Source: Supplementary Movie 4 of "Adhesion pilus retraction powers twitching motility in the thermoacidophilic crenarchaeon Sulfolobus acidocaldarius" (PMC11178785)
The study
The authors film live cells on glass at high temperature (normal growth is at 75 °C), compare strains lacking different surface appendages, and fluorescently label the cell surface to see the pili directly. Archaea lack PilT, the ATPase that bacteria use to disassemble type IV pili.

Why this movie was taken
It is one of the recordings used to follow and measure individual adhesion (Aap) pili. The strain is ∆upsE∆arlJ, which cannot make UV-inducible pili or archaella, so Aap pili are its only type IV pili. Surface proteins are labelled non-specifically with Alexa Fluor 568 NHS-ester; the paper says the cell wall gives a bright signal and Aap pili appear as thin fibres. Contrast appears inverted, so label is dark on a pale, noisy background. Single panel, instant structured illumination microscopy (iSIM), one frame every 0.5 s, printed clock 0.0 to 33.5 s. Scale bar 2 µm.

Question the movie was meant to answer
What, if anything, happens over time to a labelled pilus and to the cell bearing it?

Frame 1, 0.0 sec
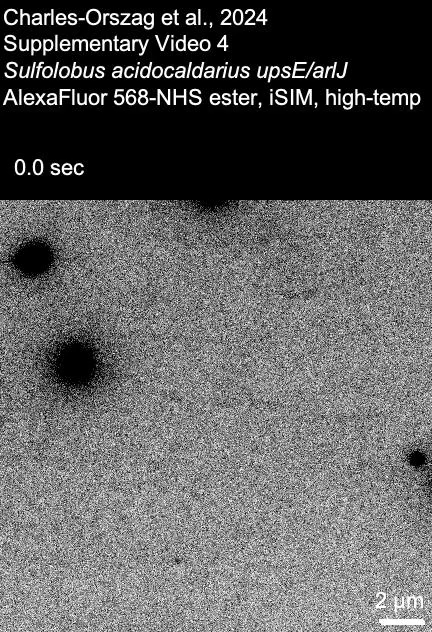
These are cells of *Sulfolobus acidocaldarius*, small round archaea wrapped in a protein S-layer that lies directly over a single membrane. From other work, an Aap pilus is a helical polymer of small pilin subunits. PibD trims the prepilins, and the cytoplasmic ATPase AapE, working with the membrane platform AapF, is thought to drive their assembly from the membrane into a fibre. In many bacteria, PilT reverses this process, returning pilins to the membrane and pulling the cell along. Archaeal genomes have no PilT [PMC11178815], so a pilus might be expected only to grow, stay put or break. If a fibre shortens toward its base, or a cell is drawn along it, some other mechanism must be at work.

At the start, the cells are sparse and separate, and the NHS-ester loads their walls so heavily that glow exaggerates their size. The larger cell, just below the one nearest the upper left corner, already has a candidate Aap pilus: a very faint, broken, nearly straight fibre lies across the open space on its inner side and fades about 11 µm from its flank. Its line points back to the edge of the cell, though glow hides the junction. The label is non-specific and this strain still makes non-pilus threads [PMC9715654], so the identity is probable, not certain. A hint of a fibre on the upper left cell's outer side is no clearer than its glow. One frame cannot show whether any cell is anchored or moving.

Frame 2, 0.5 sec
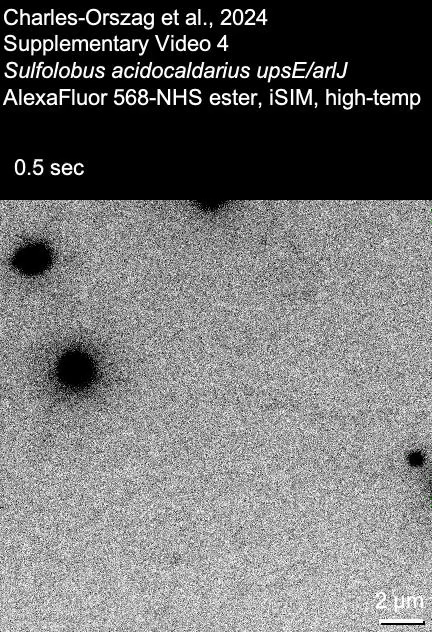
The larger cell jiggles sideways while the neighbours stay put, as a cell held at one point would. Over this half second the upper left cell and the small body at the right edge barely move, so the larger cell's shift of about 0.25 µm is not stage drift. In hot, thin medium, a free cell about 1 µm across should wander about a micrometre in this time, so such a small step suggests tethering or close surface contact.

The step is almost wholly across the line of the candidate Aap pilus, with hardly any movement along it. A tether many micrometres long permits exactly that, because swinging sideways barely changes its length. The fibre itself is still just detectable in the same place, so it probably lies on or close to the glass. A single step is no evidence of pulling, and no shortening can be judged yet.

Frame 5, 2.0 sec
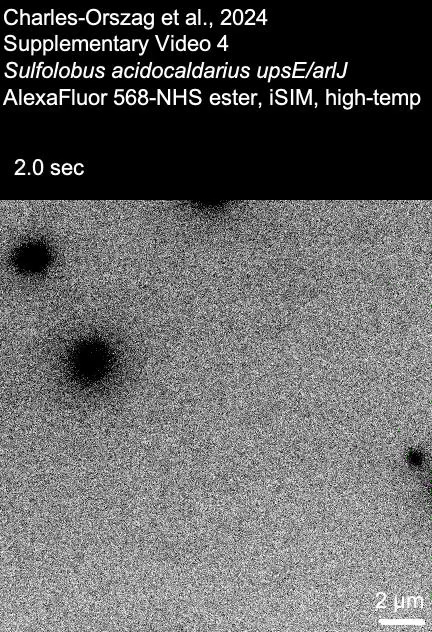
The larger cell swings sideways on its attachment while creeping along the candidate Aap pilus. Over 1.5 s it travels about 0.75 µm, in steps of roughly 0.3, 0.2 and 0.6 µm. The last and largest is mostly across the fibre and in the opposite direction from the earlier sideways steps, as thermal jiggling would give. Underneath that jitter, each step also gains about 0.2 µm along the fibre.

Three small gains in one direction do not prove a pull; a drifting cell could make them too. A pull would show as continued gains along the fibre while the sideways steps cancel out. The upper left cell and the small right-hand body stay within about 0.1 µm of their places, so the stage is not carrying everything along. The fibre sits at the limit of the noise, and the cells' softer edges come with changing contrast, not wall loss.

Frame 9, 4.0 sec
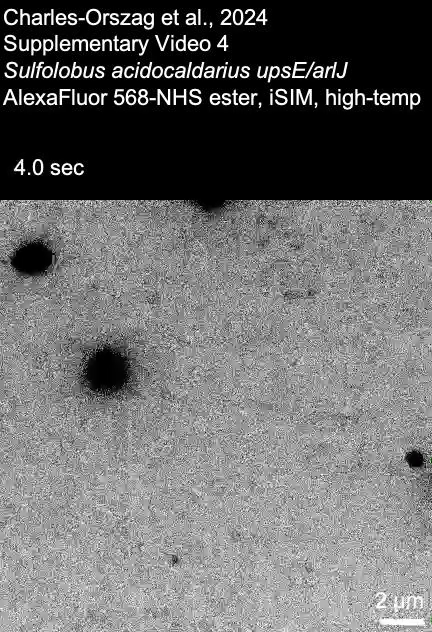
The larger cell keeps advancing along the candidate Aap pilus, covering about 0.8 µm net in 2 s. All four half-second steps gain 0.1 to 0.3 µm along the fibre, averaging close to 0.4 µm/s, while the sideways steps change sign. Motion that is steady along the fibre and random across it makes a pull more plausible, because free thermal motion should be equally large in both directions. Slow flow remains possible.

The faint streaks in the open space ahead of the cell are now better read as parts of one fibre. They fall on a nearly straight line through the cell's leading flank and out to roughly 10 µm from it, in the place where the line lay earlier. Its far part has not followed the cell, so it is probably stuck to the glass. The neighbours hold their places and probably remain anchored. A tiny labelled speck lies on the glass far from any cell, perhaps a shed vesicle or wall fragment.

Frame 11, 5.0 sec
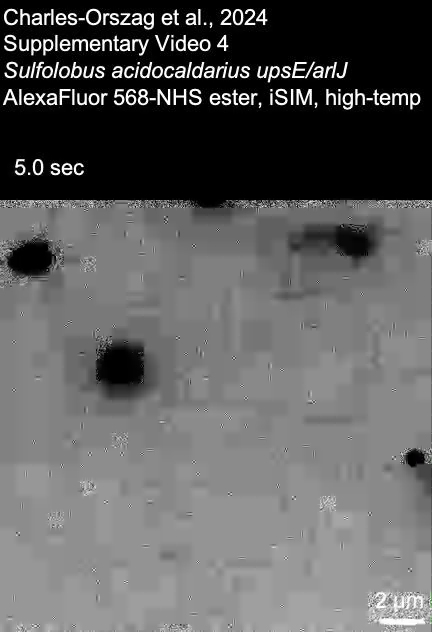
A new cell sweeps into view, too fast to be reeled in by a pilus. It is at the right edge at 4.5 s and about 3.5 to 4 µm further into the field at 5.0 s, assuming it is the same cell. Without archaella it is not swimming by that route, and the step is large for diffusion alone, so convective flow is the likeliest carrier. The anchored cells stay put, so the stage did not move.

The labelled band about 2 µm long on its leading side lies along its direction of travel, so it is probably motion smear coarsened by compression, not a pilus. The short bent line near it was on the glass before the cell arrived, so it does not belong to this cell.

The larger cell gains about 0.6 µm along its candidate Aap pilus in this second, the opposite way from the newcomer, so the stream carrying that cell is not what moves it, at least not at the same height. The outer part of the fibre keeps its place, but repeated background texture between frames begins here and makes its exact length unreliable.

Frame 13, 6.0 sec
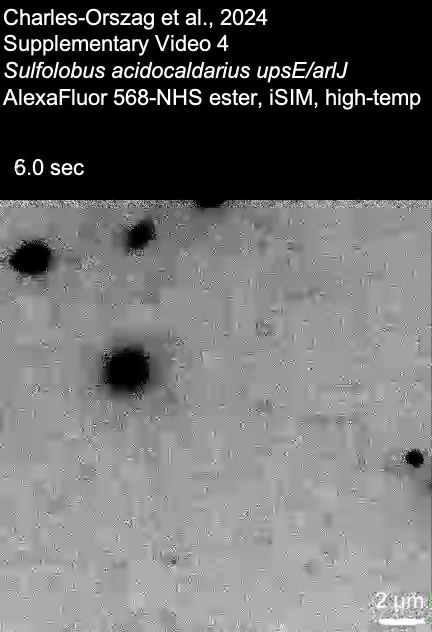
The newcomer is probably being swept along by fluid, not reeled in by a pilus. Assuming it is the same cell, it crosses about 7 µm in the first half second and 2.5 to 3 µm in the next, on a nearly straight path toward the upper left cell. Bacterial type IV pili typically retract at around 1 µm/s, so roughly 14 µm/s is hard to explain by that kind of motor. Convection in the heated medium could do it, while the anchored cells resist the flow. The cell is smeared at 5.5 s, then compact and oblong at 6.0 s as it slows. A snagged pilus could be braking it, but slackening flow or drag near the glass would do the same.

The larger cell meanwhile gains another 0.25 µm or so along its candidate Aap pilus, against the direction the newcomer is travelling, with sideways jitter of 0.2 to 0.3 µm. A cell merely lying loose in that stream should have been pushed back, so it has a hold on the glass and perhaps a pull from the fibre.

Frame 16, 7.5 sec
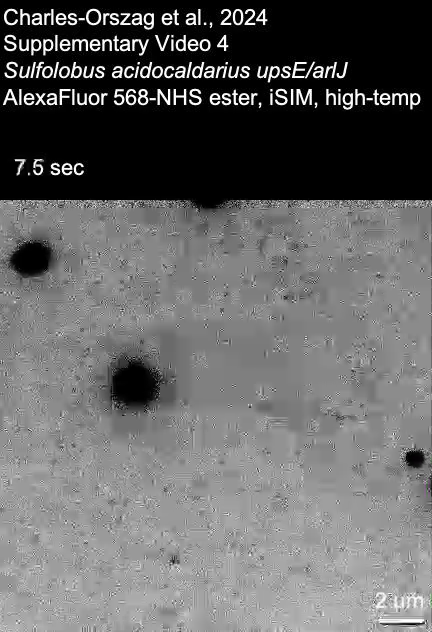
The passing cell does not stay on the glass. After slowing at 6.0 s it covers about 4.5 to 5 µm in the next half second, skims past the upper left cell, and is gone by 7.0 s. A pilus holding it at 6.0 s now looks less likely than uneven flow, unless a brief hold gave way. The dark patches beside the upper left cell at 6.5 s are smeared and broken up, so they could be this cell alone or two cells. The upper left cell does not budge, consistent with firm adhesion.

The larger cell shifts about 0.7 µm net in 1.5 s. First it gains nearly 0.3 µm along its candidate Aap pilus; then it pauses in that direction and swings across the fibre, with its largest step last. This runs roughly opposite to the passing cell, so the same stream is not carrying it, although flow can differ with height. The fibre's outer half stays in place between the larger cell and the right-hand body, but repeated background texture makes its length unmeasurable here.

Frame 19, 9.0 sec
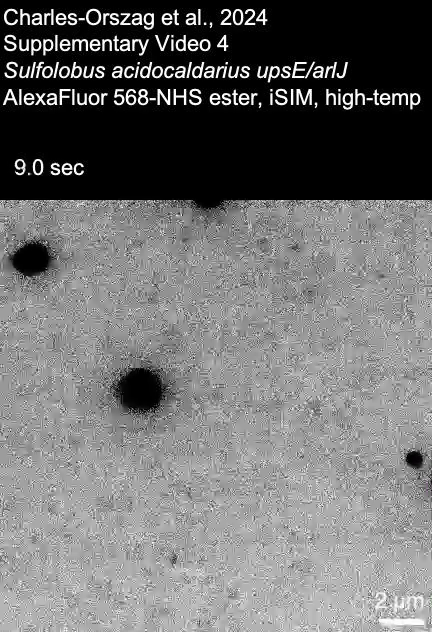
The larger cell swings out to the side and back, as a cell on a long pilus tether would. It moves about 1 µm across the line of its candidate Aap pilus in the first half second, hardly shifts in the next, then returns about 0.7 µm. Along the fibre it never goes back: it gains about 0.25 to 0.3 µm over the 1.5 s. The swing therefore does not count against a pull. A pilus gripping the glass many micrometres ahead would leave the cell free to pivot sideways, because even a 1 µm swing barely changes the distance to the grip. Thermal motion is enough to drive it, and recoil after a sideways contact let go would also do.

The upper left cell and right-hand body hold their places, so they still look firmly anchored. The fibre is hard to follow in these compressed frames, and its faintness here says nothing about its length.

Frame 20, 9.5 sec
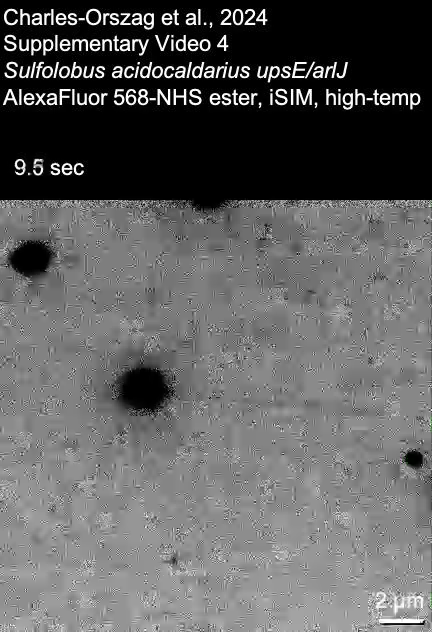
The larger cell is in a quiet interval, creeping forward about 0.15 µm along its candidate Aap pilus with almost no sideways movement. The pause in its swinging would suit a fibre pulled straighter or a brief hold by the glass; one step cannot tell these apart.

The fibre survives in this frame despite the smoothing. Broken dark stretches lie along one nearly straight line ahead of the cell, in the same place as before, with the darkest about 5 µm from its centre. The fibre has kept its position while the cell has approached, which is what anchoring to the glass predicts.

The upper left cell and right-hand body stay in place, as does a cell only partly in view at the upper edge, which also appears to be held at the surface. A labelled speck far from the cells does not move either, so it is probably stuck to the glass.

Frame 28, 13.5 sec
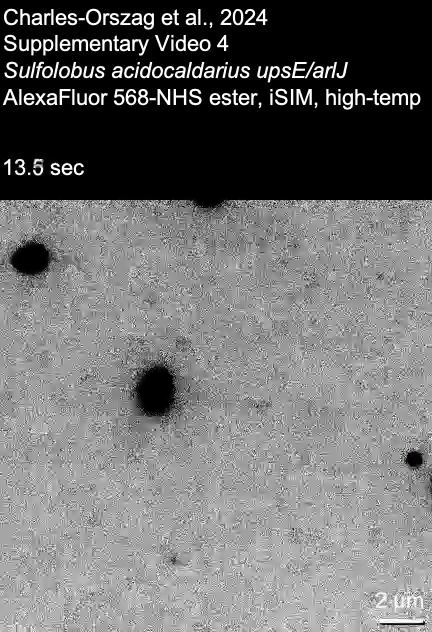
The larger cell is now plainly in line with an Aap pilus lying on the glass, and it advances along it slowly. A faint, nearly straight line runs from its leading flank across the open space for about 8 to 9 µm, with a darker stretch that stays in one place. The line starts at the cell's side and nothing similar lies behind the cell, so it is probably attached to it.

The cell gains only about 0.55 µm in 4 s, roughly 0.15 µm/s, its slowest stretch so far. It edges forward until 11.0 s, slips back about 0.25 µm near 11.5 s, the first clear backstep along the fibre, then creeps forward again. A free cell should wander much farther, so it is held. The slip could be a grip giving way, a brief run of pilus growth or release of tension; the base is hidden in the cell's glow, so these cannot be separated. The cell's late oval outline may mean tilting or rolling. The other cells remain anchored.

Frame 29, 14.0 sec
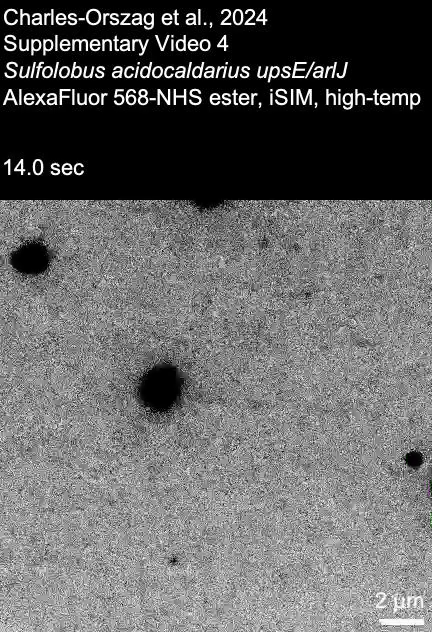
The larger cell takes another step of about 0.3 µm toward the right-hand body, roughly 0.2 µm of it along its Aap pilus, so the slow stretch with its backstep seems to be over. This frame keeps more fine texture, and the weak, broken fibre still runs from near the cell's leading flank through the darker stretch, now a little over 4 µm from the cell's centre, and on beyond it.

The darker stretch stays in place while the cell closes on it, as expected if the fibre is stuck to the glass and the cell is reeling itself in. One step of this size proves little by itself, since slack in the fibre could give the same approach. The junction with the cell stays hidden in glow.

The cell's outline changes from upright oval to rounder and tilted, so it has probably rolled or turned slightly as it moved. Its neighbours stay anchored, ruling out stage drift.

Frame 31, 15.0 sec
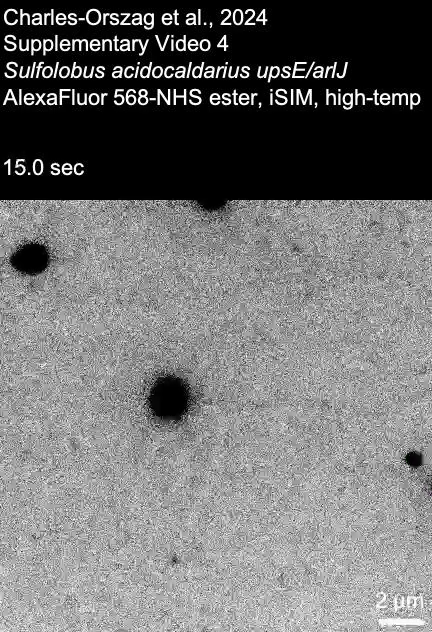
The larger cell keeps advancing along its Aap pilus. Over this second it makes two steps of about 0.3 µm each, gaining close to 0.2 µm along the fibre each time, so the speed in the fibre's direction is about 0.4 µm/s. That lies below the roughly 1 µm/s typical of bacterial pilus retraction, as a slower, PilT-free mechanism might give, although drag or a second contact could also slow it.

The rest of each step is sideways, toward the line of the fibre. This brings the cell nearly into line with it, as a cell swinging into line with a taut tether would be. The fibre is still visible ahead, with its darker stretch unmoved, so the span between cell and stretch has shortened by the distance the cell has moved. The upper left cell and right-hand body hold still, and the cell clipped by the upper edge makes no convincing move.

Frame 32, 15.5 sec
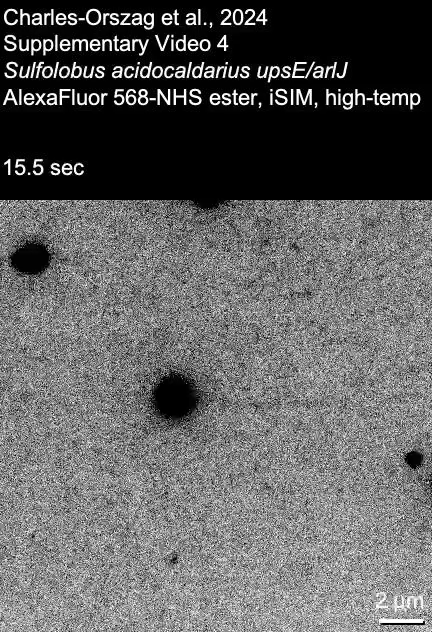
The larger cell is moving straight along its Aap pilus. A thin, nearly straight trace runs from close to its leading flank toward the right side of the field for roughly 6 to 7 µm, and the cell steps another 0.25 µm almost directly along it. Straightness would suit a fibre under tension, although one lying flat on the glass would look the same. The far part of the trace ends about where it has been, so the free span has become shorter because the cell has come closer, not because the tip has drawn back. That is the geometry of a pilus gripping the glass and being taken up at its base. The junction itself is lost in the cell's glow, so the uptake is inferred from the shrinking span.

The upper left cell holds still, with a faint stub about 0.5 µm long on its inner side that could be a short pilus or wall glow.

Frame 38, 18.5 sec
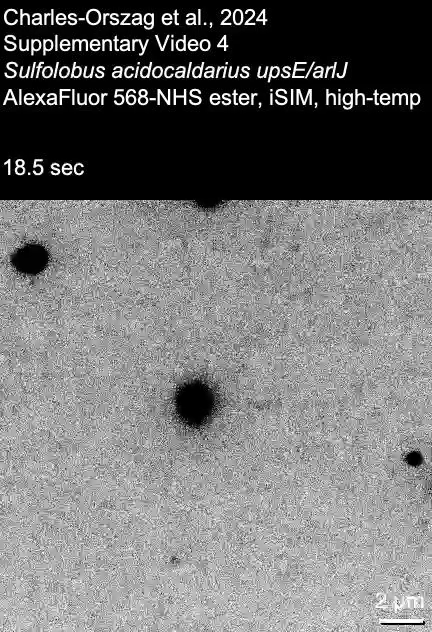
The larger cell continues to shorten the span of its Aap pilus, and active retraction is the best explanation so far. It first swings about 0.5 µm across the fibre and mostly returns, yet it still gains along the fibre during the swing. From 16.5 s it takes four small steps in the same general direction, covering about 0.7 µm. Over the whole 3 s it advances about 0.9 µm along the fibre, roughly 0.3 µm/s, without a single backstep in that direction. Thermal jiggling alone should produce as many backsteps as forward ones, and the other cells hold still, arguing against drift.

The darker stretch stays in place while the cell closes to about 3 µm from it. The fainter part beyond also remains, ending about where it did before, roughly 6 µm from the cell's leading edge. The fibre has therefore neither detached nor drawn in its far end; the lost length is on the cell's side. Its base is still hidden by glow.

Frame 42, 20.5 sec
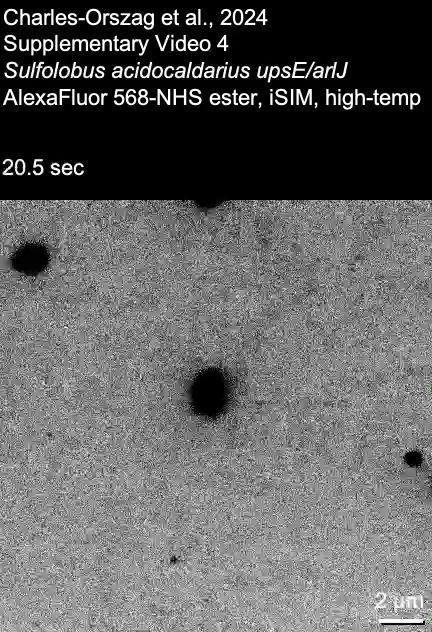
The larger cell keeps advancing along its Aap pilus. All four half-second steps carry it forward, adding about 0.7 µm at roughly 0.35 µm/s, with no backstep along the fibre since the slip near 11.5 s. The neighbours still hold their places.

The third step also swings the cell sideways by about 0.4 µm, leaving its centre off to one side of the fibre, though the line still meets its flank. A second pilus could be pulling, since a faint diffuse band seems to extend diagonally ahead of the cell, but that band is barely above noise. Rolling or thermal jiggling would also do.

The fibre is clear again in the current frame, about 5 µm long from the cell's leading edge and in its former place. A fibre that stays put while the cell eats into its length from one end fits uptake at the base, with the pilins presumably returning to the membrane. The junction remains unresolved.

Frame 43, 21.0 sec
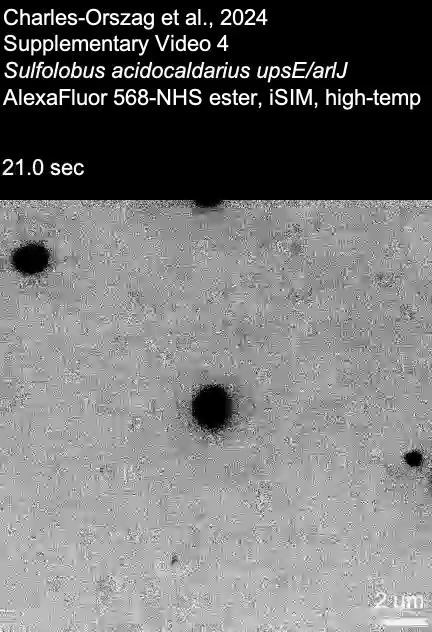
The larger cell swings sideways about its grip while hardly advancing. In half a second it moves about 0.7 µm across the line of its Aap pilus and only about 0.1 µm along it, crossing from one side of that line to the other. With the fibre gripping the glass several micrometres ahead, such a swing changes the distance to the grip by less than 0.1 µm, so it does not argue against slow, continued shortening. It does show that the cell body itself is not firmly stuck to the glass. Thermal jiggling could drive the swing, and so could another weak attachment letting go.

The cell moves away from the diagonal band suggested at 20.5 s as a second pilus, making that pull less likely. Its outline also becomes rounder, perhaps because it rolled. The neighbours stay anchored. Compression has smoothed the background, so the fibre is hard to follow in this one frame, and its fading is not evidence of loss.

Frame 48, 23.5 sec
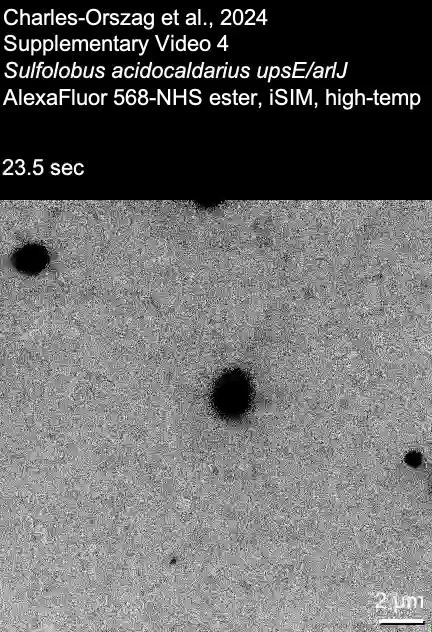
The larger cell resumes its advance along its Aap pilus. All five half-second steps, of about 0.15 to 0.4 µm, carry it forward, totalling about 1.1 µm, with a speed along the fibre of roughly 0.35 µm/s, close to that of the earlier run. The repeated pace and lack of backsteps favour a pull over free jiggling, and the still neighbours argue against stage drift.

The cell now overlaps the place where the darker stretch lay, and no fibre is left on the glass behind it. The fibre's outer part still lies ahead, faint, ending where it did before, so the free span is down to about 4 µm. Loss of fibre at the cell and not at the far end is what retraction at the base predicts.

After the first step the cell also veers diagonally, to one side of the fibre's line. That is within its usual sideways swing, although a second pilus or another contact could contribute; the faint label diagonally ahead is too close to glow and noise to identify. The cell also becomes more oblong, possibly by rolling.

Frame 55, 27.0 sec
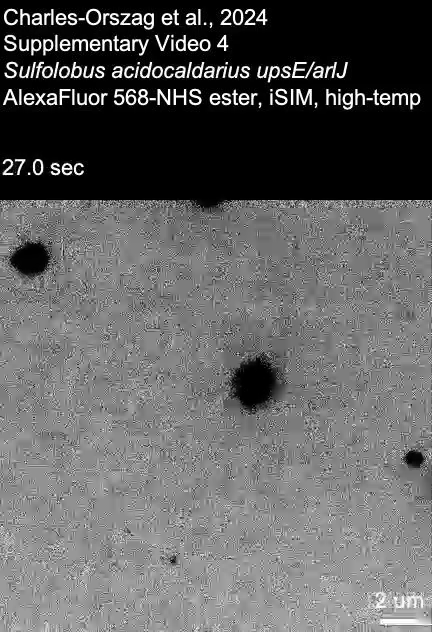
The larger cell is still being carried forward, with pauses. Its net displacement is about 1.1 µm in 3.5 s, and along its Aap pilus it gains about 1 µm, roughly 0.3 µm/s, with no backstep. It first slips about 0.3 µm sideways, then moves diagonally on the other side, advances slowly between 25.0 and 26.0 s while swinging back and forth, and makes a step of nearly 0.5 µm before slowing again. The upper left cell and right-hand body stay still, so this is not stage drift.

Only a short outer piece of the fibre remains ahead of the cell, faint but recurring in place at its former far end, roughly 3 to 4 µm from the leading edge. The cell now covers or has passed the old darker stretch, and no fibre lies behind it. Continued shortening at the base fits best, with the stop-and-go rhythm suggesting pauses or contacts that grip and slip. Diffuse label on the cell's diagonal leading side never resolves into a second fibre.

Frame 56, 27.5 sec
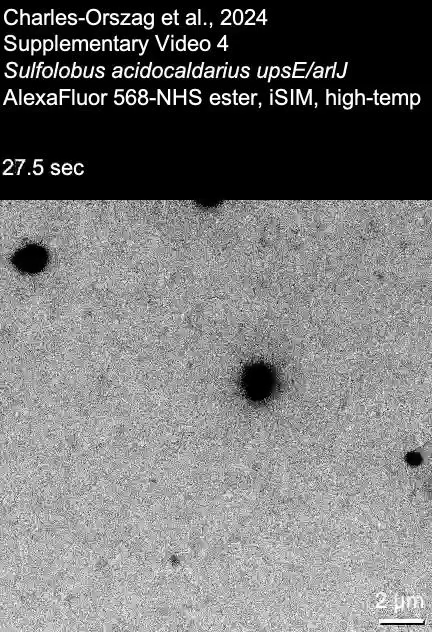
The larger cell creeps about 0.2 µm along its Aap pilus, continuing the same slow advance with little sideways swing. A step of this size is close to its average pace, so it need not mean that shortening has stalled. The upper left cell and right-hand body and the stuck speck stay in place.

The short outer piece of fibre is not convincingly visible in this frame, although fine texture is kept. It often drops out of single frames and recurs in its place in the preceding seconds, so its absence here is weak evidence for loss. The stuck speck keeps its contrast, so bleaching is not erasing the label. The part of the fibre nearer the cell is a different matter: the cell has moved over the place of the darker stretch and left no line behind, so that length has probably been taken up. The label around the cell looks like a general halo, which weakens the second pilus suggested on its diagonal leading side. The upper left cell keeps its pointed outer side, probably body shape.

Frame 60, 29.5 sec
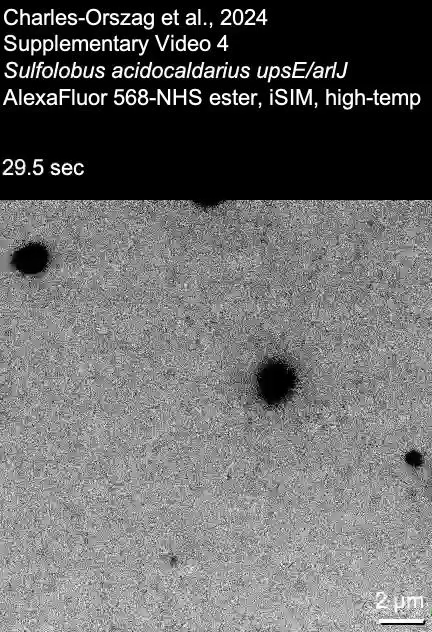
The larger cell keeps advancing along its Aap pilus, covering about 0.75 µm net in 2 s, roughly 0.37 µm/s, close to its earlier runs. It steps forward by about 0.2 µm, slips about as far sideways with little advance, steps forward again, then makes its largest step, nearly 0.4 µm, partly undoing the sideways slip. It makes no backstep along the fibre, while the upper left cell and right-hand body stay put, so the stage is not drifting.

A faint remnant of the fibre still lies just beyond the cell's leading halo over these seconds, no more than 2 to 3 µm long, with its far end unmoved. The advance along a fixed line toward a fixed end is what a retracting pilus should give. A cell gliding or rolling under weak flow should instead wander as freely along that line as across it, and should leave the fibre lying behind it. The sideways slips fit a round body pivoting on a single attachment.

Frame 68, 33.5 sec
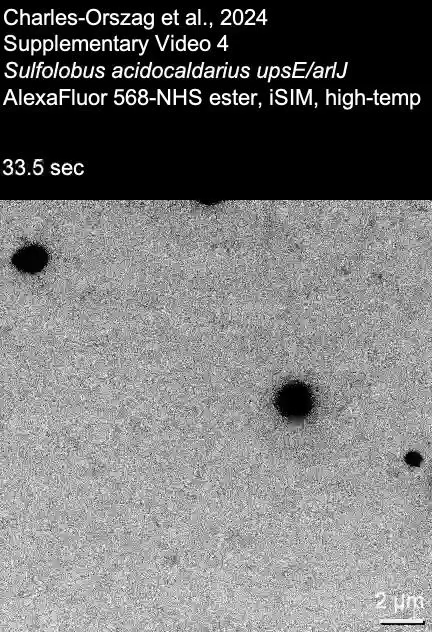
The larger cell keeps drawing itself along its Aap pilus to the end of the recording, though more slowly. It moves about 1.2 µm net in 4 s and gains about 0.85 µm of that along the fibre, close to 0.2 µm/s, along a zigzag. It slips sideways, edges forward between 31.0 and 32.0 s, then swings back about 0.8 µm across the fibre until it lies almost in line with it again. The anchored cells hold still, so this is not stage drift.

Only a stub of fibre remains ahead of the cell, about 1.5 to 2 µm long, with its far end in the same place as before and no line on the glass behind. The cell has therefore consumed nearly the whole visible fibre by moving up it. Single-pilus retraction is the best reading, and it requires disassembly without PilT. From other work, AapE has been suggested to disassemble the fibre as well as build it, and weakened bacterial pili can retract without ATPase help [PMC11178815]; nothing here distinguishes these. The slowing could mean that little extended fibre is left, or that the body's own contacts hold it back.

